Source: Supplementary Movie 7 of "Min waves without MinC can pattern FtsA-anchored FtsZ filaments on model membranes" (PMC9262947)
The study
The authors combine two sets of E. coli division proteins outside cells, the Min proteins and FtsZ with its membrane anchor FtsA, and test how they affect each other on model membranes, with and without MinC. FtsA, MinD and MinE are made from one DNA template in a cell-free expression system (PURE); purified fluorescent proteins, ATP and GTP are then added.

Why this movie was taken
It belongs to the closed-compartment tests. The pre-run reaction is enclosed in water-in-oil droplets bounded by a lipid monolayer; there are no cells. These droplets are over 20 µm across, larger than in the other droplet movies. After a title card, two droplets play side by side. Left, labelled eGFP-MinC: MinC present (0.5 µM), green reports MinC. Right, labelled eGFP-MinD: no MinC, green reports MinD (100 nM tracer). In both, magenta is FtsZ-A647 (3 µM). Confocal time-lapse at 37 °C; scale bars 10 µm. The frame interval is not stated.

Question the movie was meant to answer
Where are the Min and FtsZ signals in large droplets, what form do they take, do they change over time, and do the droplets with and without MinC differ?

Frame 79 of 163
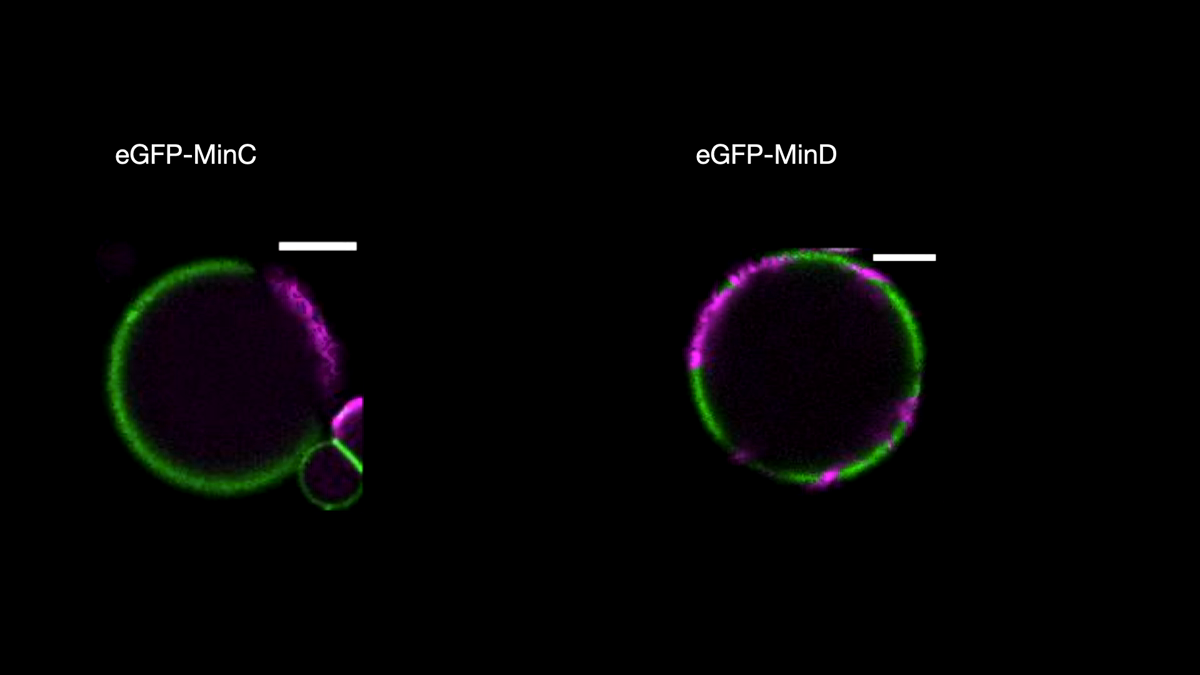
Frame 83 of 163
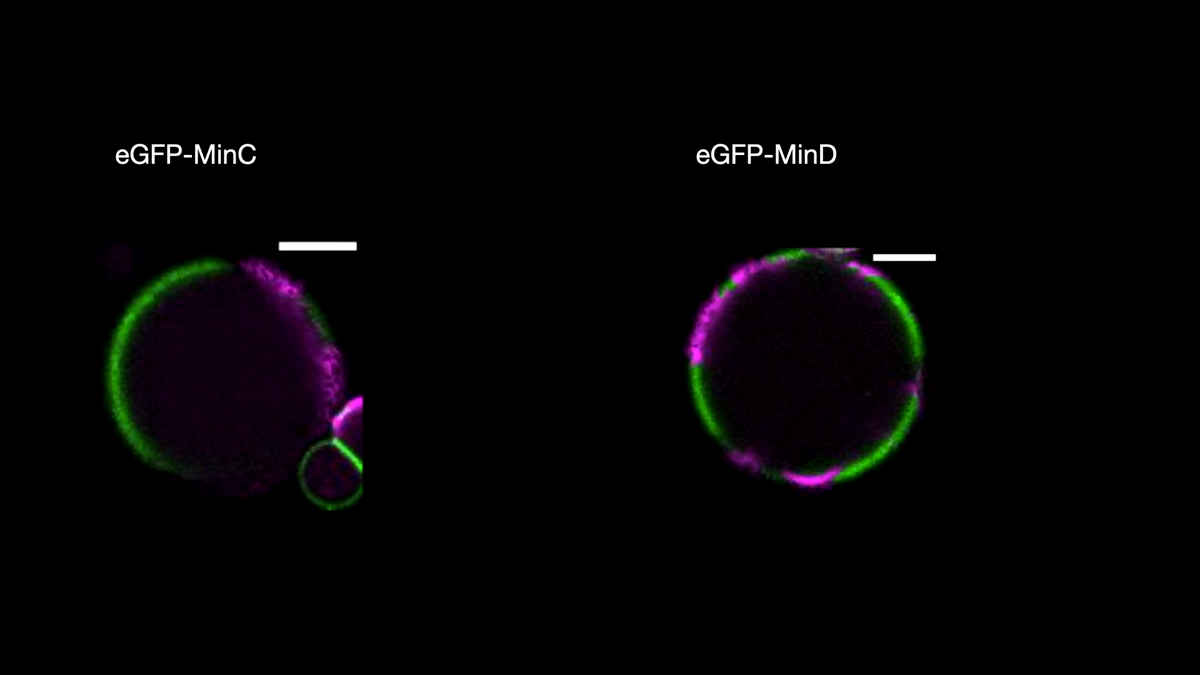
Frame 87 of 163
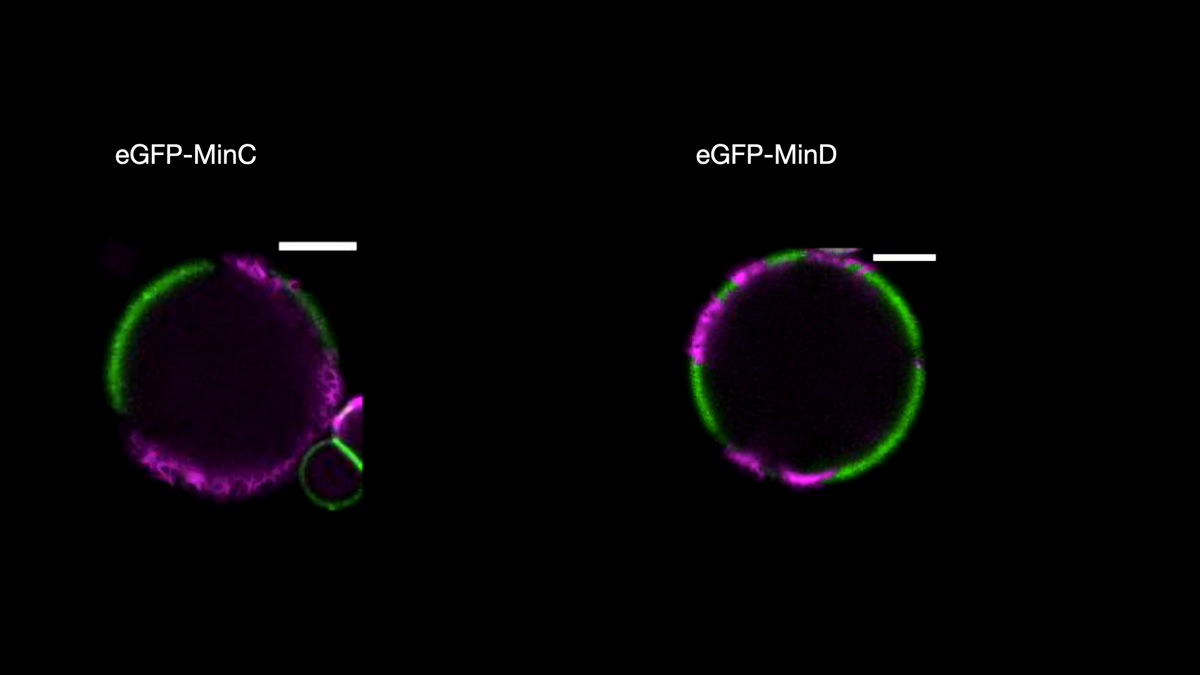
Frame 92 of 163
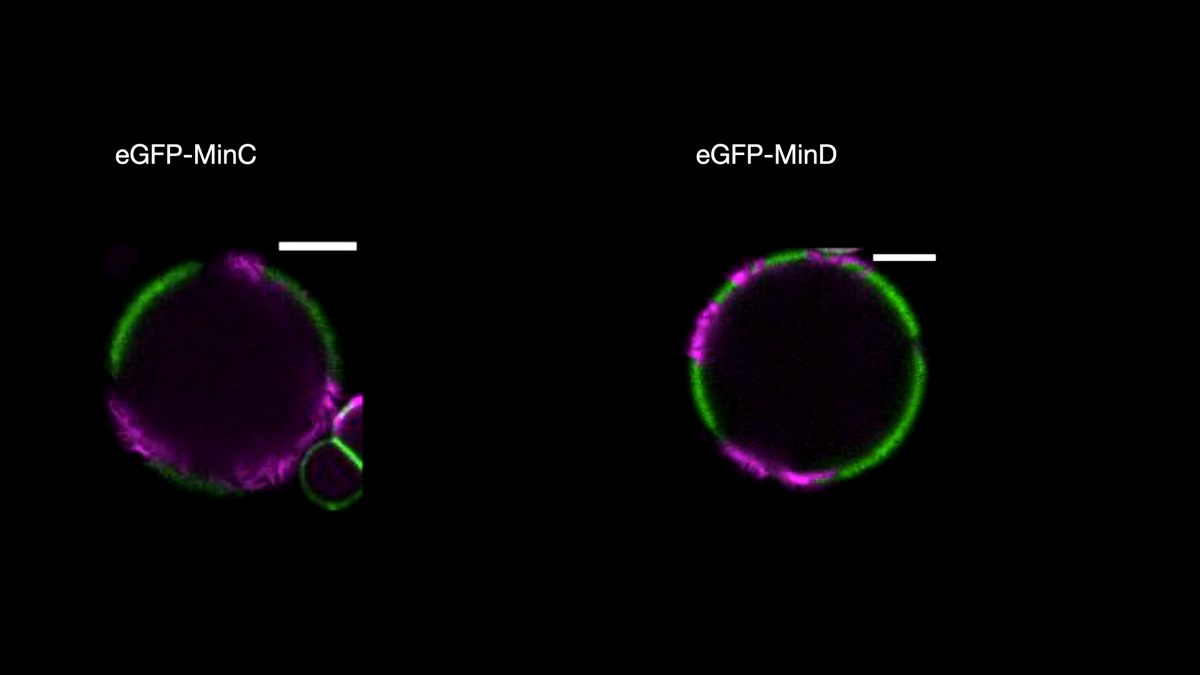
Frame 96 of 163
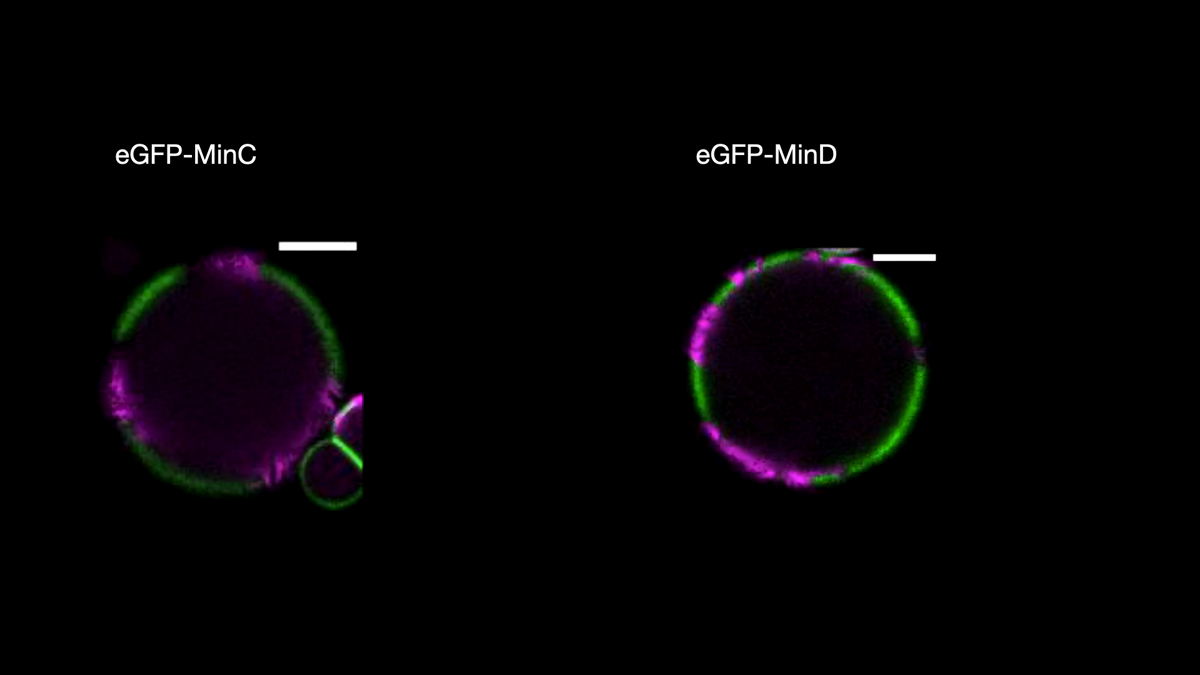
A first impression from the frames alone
Min rebinds in the order it let go, as if each stretch of membrane runs a local recovery clock. Seen: eGFP-MinC leaves the side facing the neighbours first (open by 79) and is back there first (83). It leaves the lower rim by 83 and is back by about 92. It leaves the upper-left arc around 100 and returns at about 115-120. All three zones fill with FtsZ mesh, yet the order of return follows the order of release, not the FtsZ density. Inference: FtsZ passively occupies a Min-free window timed by MinD/MinE recovery. The last window looks about twice as long as the first two, perhaps because most MinD is already bound elsewhere by then. The notes describe each zone separately but do not link the timings. Only one sequence exists, since the clip replays from 125.

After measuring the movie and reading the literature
Min returns in release order: an ordinary wave
In one droplet, Min proteins leave and later return around the rim in the same order, but the waiting time varies about threefold and the order is no tighter than shuffled delays give, so an ordinary passing Min wave fits better than a fixed local timer.

Whole-surface imaging, MinD and MinE signals in this droplet, and a second cycle are all missing, so the cause of the timing cannot be tested here. What can be tested is whether the timing looks like a local clock. It does not.

In one MinC droplet, Min leaves the membrane place by place, FtsZ mesh fills the vacancy, and Min returns. The reader saw this correctly. The clip holds 25 distinct acquisitions and then replays. Min leaves the right side, then a separate lower stretch; the empty bands spread and meet at upper left. The wait is 4.4 acquisitions on the right, 4.3 below and 8.9 at upper left.

A clock predicts a constant wait, or an order tighter than the spread of release times would give. Waits range from 3.7 to 11.7, and an early-released arc waits 10.0. Shifting the waits around the rim still gives a median correlation of 0.84 between release and return, and 20-50% of shifts match or beat the observed value, depending on threshold. In other droplets, order beats the shuffle in only 2 of 15 patches. One feature favours local recovery: Min reappears below as a separate focus. A wave entering from outside the section would look the same.

In this event the return front moves more slowly than the release front on both flanks at every threshold, so the gap widens away from the foci. I expected this to be general. It is not: it appears in 2 of 10 patches elsewhere, and a circling droplet keeps a nearly constant gap.

FtsZ could be a passive occupant: its peak is lowest where the window is longest. But integrated FtsZ rises with the wait here, and peak FtsZ does so in most other patches, as it would if longer windows collect more FtsZ, or if FtsZ held Min back. On flat membranes without FtsA, Min-free gaps still recur, but that is a different geometry. Depletion of Min is not supported in this plane, where rim MinC was 63-67 at the last return against 95 at the start; the rest of the surface is unmeasured.

The source paper reports moving, antiphase Min and FtsZ domains and shows such bands in Fig. 4b, without local delays. Phase waves as shifted local oscillations are already described for Min.

Verdict: the observation is real, one sequence of a known wave; the claim of a local timer is not carried by it.

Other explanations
Causes can combine, so percentages overlap.
1. Fixed local recovery clock (about 8%). For: MinC reappears at the lower rim as a separate focus. Against: threefold range of delays; orthogonal slope 1.41-1.53; order not beyond the null; 2 of 15 patches elsewhere.
2. Late return slow because most Min is bound elsewhere (about 10% as main cause). For: returning Min at upper left is dim (34 vs 79 grey levels on the right). Against: mean rim MinC at the last return is about 63-67, below 95 at the start; an early-released arc waits as long. Not excluded: whole surface is unmeasured, lumen green is clipped to zero, and bleaching could dim later signal.
3. FtsZ density delays Min (about 10%). Against: lowest peak FtsZ (88 vs 139 and 124) in the longest window. For: time-integrated FtsZ rises with delay (+0.51), and delay rises with FtsZ peak in most other patches measured, though a longer window would itself collect more FtsZ. Needs a no-FtsZ droplet, which was not filmed in the opened movies.
4. Lingering MinE varying with place (cannot tell). Compatible with PMC3854456; delay barely tracks pre-release MinC (rho 0.15).
5. Out-of-plane wave geometry shapes the apparent delays (about 40% as a contributor); no z data.
6. Splice or loop artefact: excluded within 72-124; the second cycle is a replay.

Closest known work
Nearest: PMC8175580 (opened, passages): Min patterns in chambers of varied height; phase waves described as 'merely phase-shifted local oscillations'. Same: the local-clock idea for Min. Differs: no FtsZ, flat chambers.
PMC9177070 (opened, passages): travelling and standing Min waves with a MinC reporter and rim kymographs in artificial cells; MinE lingers briefly; attachment/detachment balance selects the mode. Differs: no FtsA-FtsZ; no per-angle delay in passages read.
PMC3854456 (opened, passages): model with persistent MinE; MinD rises gradually and drops sharply at the trailing edge. Differs: theory.
PMC6823393 (opened, passages): expressed Min with FtsA-FtsZ on membranes; FtsZ waves presumed anticorrelated with Min.
PMC6667215 and PMC13116265 (not opened; abstracts): confinement controls Min waves.
Left as new: only a per-angle delay measurement in one droplet, which does not generalise.

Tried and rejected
Fixed local clock: tested by slope and by shuffled delays; came out against. FtsZ density as delay setter: peak and integrated FtsZ give opposite signs; unresolved. Depletion: rim MinC not near its starting level at the last return; whole surface untested. Gap widening as a general rule: tested in other droplets and rejected (2 of 10), although robust to threshold within the main droplet. Lumen MinC: clipped to zero, not measurable. The automatic patch analysis returned nothing for the main MinC droplet because of its masking setting, so that droplet rests on the per-angle analysis. A first duplicate-clip test without a shift missed the repeat and one ran out of memory; the shifted version found it.

